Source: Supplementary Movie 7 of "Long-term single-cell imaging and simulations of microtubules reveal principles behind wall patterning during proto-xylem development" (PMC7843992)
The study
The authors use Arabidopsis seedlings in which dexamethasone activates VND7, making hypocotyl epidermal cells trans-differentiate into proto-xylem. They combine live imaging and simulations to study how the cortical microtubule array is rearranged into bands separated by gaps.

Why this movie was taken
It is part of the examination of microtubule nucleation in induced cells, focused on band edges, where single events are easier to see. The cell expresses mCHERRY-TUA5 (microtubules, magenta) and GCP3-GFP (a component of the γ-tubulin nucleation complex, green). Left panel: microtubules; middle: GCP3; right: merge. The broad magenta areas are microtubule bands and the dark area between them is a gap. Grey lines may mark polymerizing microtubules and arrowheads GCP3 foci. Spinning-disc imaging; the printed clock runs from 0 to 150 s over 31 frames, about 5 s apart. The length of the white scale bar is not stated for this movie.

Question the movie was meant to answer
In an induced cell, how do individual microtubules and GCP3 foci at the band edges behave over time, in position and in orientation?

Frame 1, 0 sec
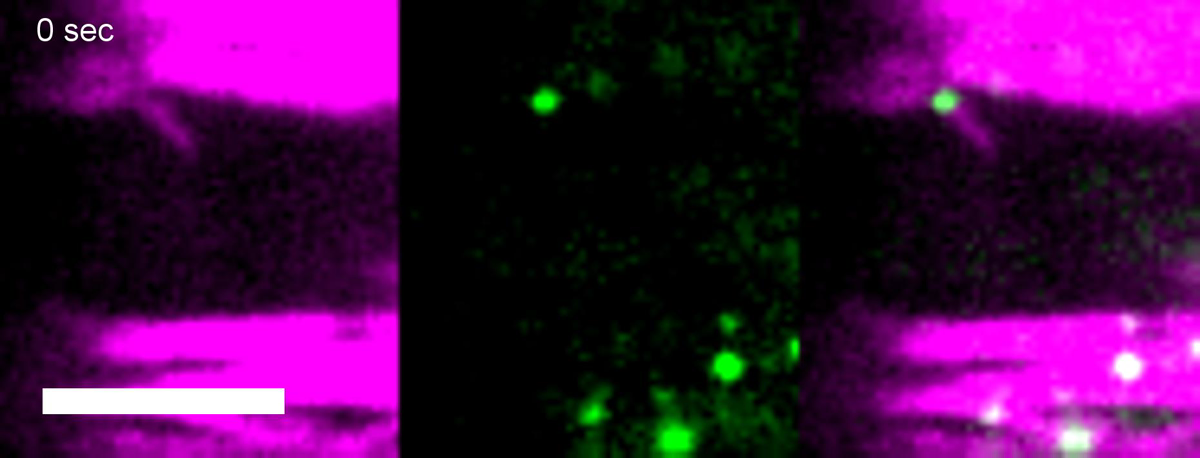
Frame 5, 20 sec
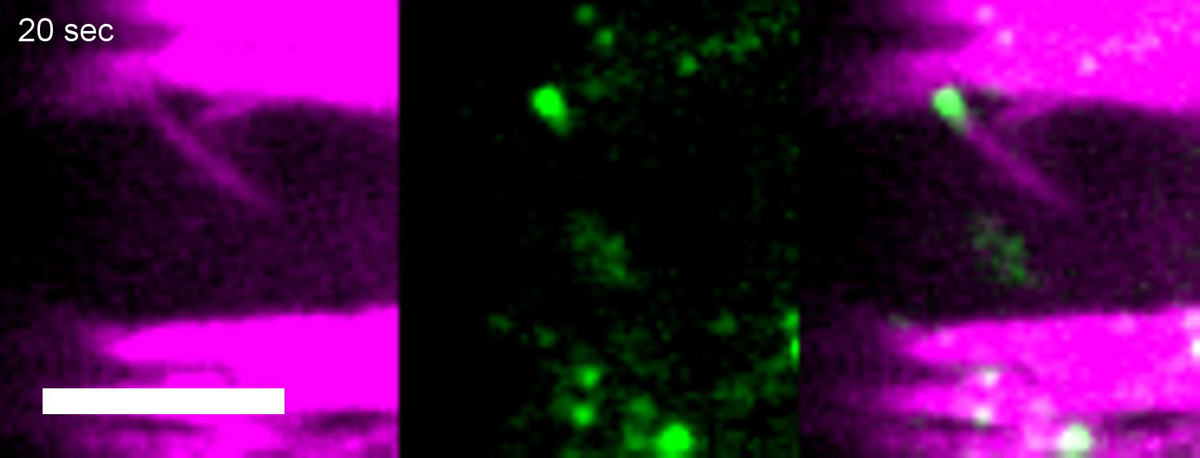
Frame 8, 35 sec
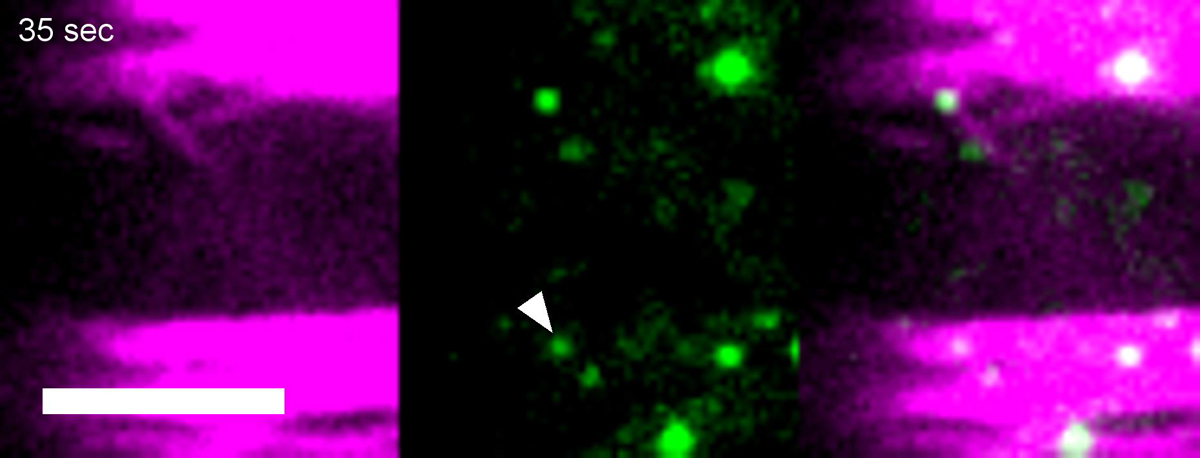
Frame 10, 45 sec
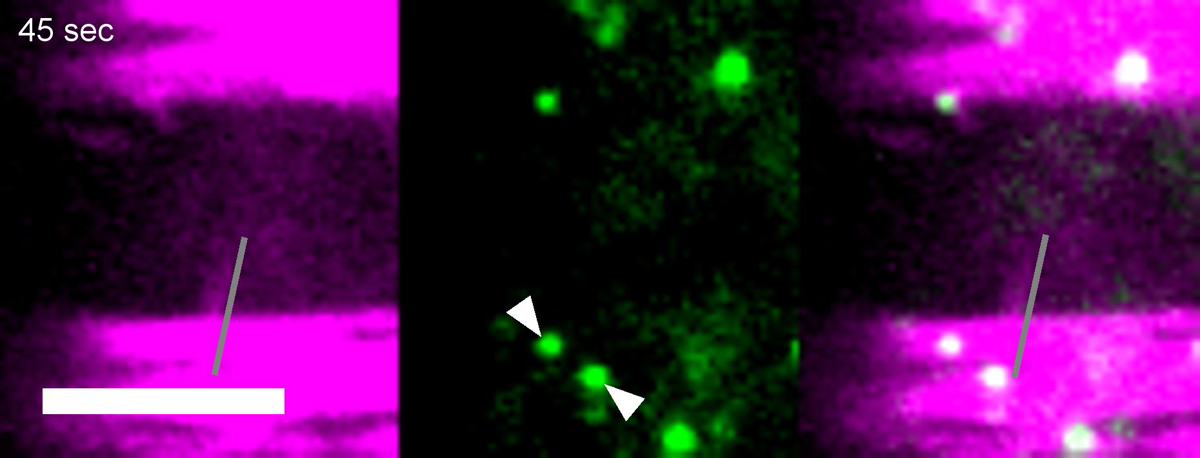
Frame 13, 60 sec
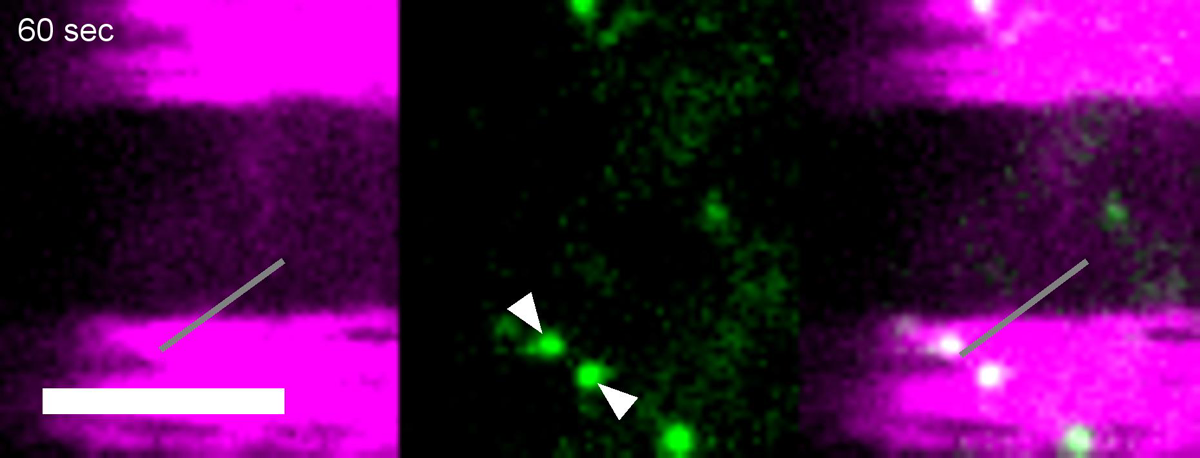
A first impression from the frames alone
Gap excursions from both bands end near the middle of the gap. Frames: the first daughter grows from the upper edge, stalls at 20-30 s with its tip about halfway across, then shrinks. The late upper strand holds at 135-140 s with its tip a little short of halfway, then fades. The authors' guide lines for the lower and middle-phase upper microtubules also end near the midline for most of the movie. Only the joined track at 85-95 s spans the gap, and that may be two microtubules. Knowledge: in metaxylem pits, ROP11/MIDD1/kinesin-13A depolymerizes microtubules locally. Inference: catastrophe or pausing may be position-dependent, strongest at the gap centre, which would keep bands apart without blocking nucleation at their edges. Alternatives are a cortex that curves out of focus mid-gap, similar lifetimes by chance, or guide lines drawn to a convenient length.

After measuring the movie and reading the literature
No special microtubule stopping point found at mid-gap
Two microtubules in this movie turn back about halfway across the gap, but a third track spans it, and counts from one other cell show no extra endings at the middle, so ordinary collapse within gaps, already reported by the paper, is the likelier reason.

The first reader saw microtubules leave both bands, stop near mid-gap and retreat, and proposed that catastrophe or pausing is strongest at the gap centre.

The count is small and mixed: 2 of 3 measurable tracks turn near the middle and 1 of 3 spans the gap. One upper strand grows to 0.53 of the gap width at 25 s and is back at 0.04 by 45 s; the late upper strand peaks at 0.48 at 135 s, then shortens and dims, so focus may contribute. Both come from the upper band. The third track runs across the whole gap at 80-95 s once the drawn lines are masked; the authors call it an anti-parallel bundle from both bands. Guide lines lie beside the polymer, sometimes with none beneath, so they are not evidence.

The claim needs catastrophe positions for many tracked plus ends, z-stacks and depolymerizer mutants. None can be had from these files. The substitute was a snapshot test in Movie 1, one cell with three gaps: of strands reaching a given depth, what fraction end there? It falls from 0.44 near the edge to 0.25-0.31 beyond the middle, with no central rise after block resampling. Synthetic images with endings twice as likely at mid-gap do give a jump. In Movie 9 the one upper strand measured passes the middle, to about 0.78.

Some results go against my simple reading. The published mean gap rate, 0.258 per end per minute, predicts only a 0.16-0.24 chance of turning before mid-gap; the highest single value in Fig. 1k, about 1.6, predicts 0.67-0.82. The Movie 1 decline would need 3-4 per minute if taken literally, so it is either inflated by short stubs or far above the mean. It is not flat, and one of its three gaps rises again, at 0.65-0.8 rather than at the middle. Movie 2 was too contaminated to weigh.

What is seen is that tips end at scattered depths, without a midline excess in the cell measured. The cause is inferred: raised instability throughout the gap, at a rate that must vary between cells. The paper already reports this raised gap catastrophe, with an out-and-back kymograph (Fig. 1i) and single-rate simulations, and suggests MIDD1 and KIN13A. PMC11811878 has since discussed graded catastrophe profiles. A weak gradient remains possible; a midline stop is not supported, and nothing new is established.

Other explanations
1. Catastrophe or pausing strongest at gap centre: about 0.07. For: 2 turning points, 0.53 and 0.48, more than the published mean rate predicts; a MIDD1 gradient is cited in PMC11811878. Against: the third track spans the gap; no midline rise in Movie 1 with a control that detects a twofold peak; in Movie 9 the upper strand is absent beyond about 0.27 at 25 s and at 35-40 s signal runs to about 0.78 (contrast 76-94 versus 14-19; a check, branch seen), 1 of 1 passing the middle; strands cross or lie within most of the gap in Movie 8, by eye.
2. Focus loss at mid-gap as the main cause: about 0.08. For: the late strand dims as a whole. Against: gap background is level from row 175 to 280 (45-48) and the 85-90 s track stays bright through the middle. No z-stack, so not excluded for the late strand.
3. Other position dependence, e.g. more endings close to bands: about 0.10. For: highest hazard near the edge in Movie 1. Against: band fuzz gives the same, and the constant-rate synthetic also falls, 0.21 to 0.11.
4. Guide lines as false evidence: accounts for the guide-line part only. Opposing-tip bundling accounts for the 80-95 s pair only.

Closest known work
Nearest: PMC7843992 (source; opened). Same: gap catastrophes, out-and-back excursions, MIDD1/KIN13A suggested. Differs: no position within the gap.
PMC11811878 (opened, passages): simulates uniform raised gap catastrophe and discusses a sinusoidal or gradual profile, matching MIDD1 speckles near gap edges attributed to Higa et al. 2024. The position-dependent idea is thus in print as a modelling option; catastrophe positions are not measured in the passages read.
PMC3865431 (opened, passages): review of MIDD1 and kinesin-13A clearing metaxylem pits; different cell type, no midline claim in the passages read.
PMC9845754 (search opening only): ICR2/ICR5 and microtubule dynamics.
Higa et al. 2024 not opened; known through citations.
Left as new: nothing established; only a small negative test of a midline peak in one cell.

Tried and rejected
Movie 2 late frames: hazard 0.45, 0.37, 0.32, 0.22, 73 spanning objects, but the overlay shows band splits and strands along bands being counted; given little weight. Its file is sampled about 20 s apart (02:31:40 to 02:32:00 in consecutive frames), so event tracking of excursions lasting about 45 s was not attempted. The 20 s tip of the first strand (0.03) is a tracker failure and is dropped. Guide-line ends rejected as tips. 163 free segments left out of the hazard test. In Movie 9 the 0.95 row is band edge and is not counted; signal at 0.86 is weak (38-47).

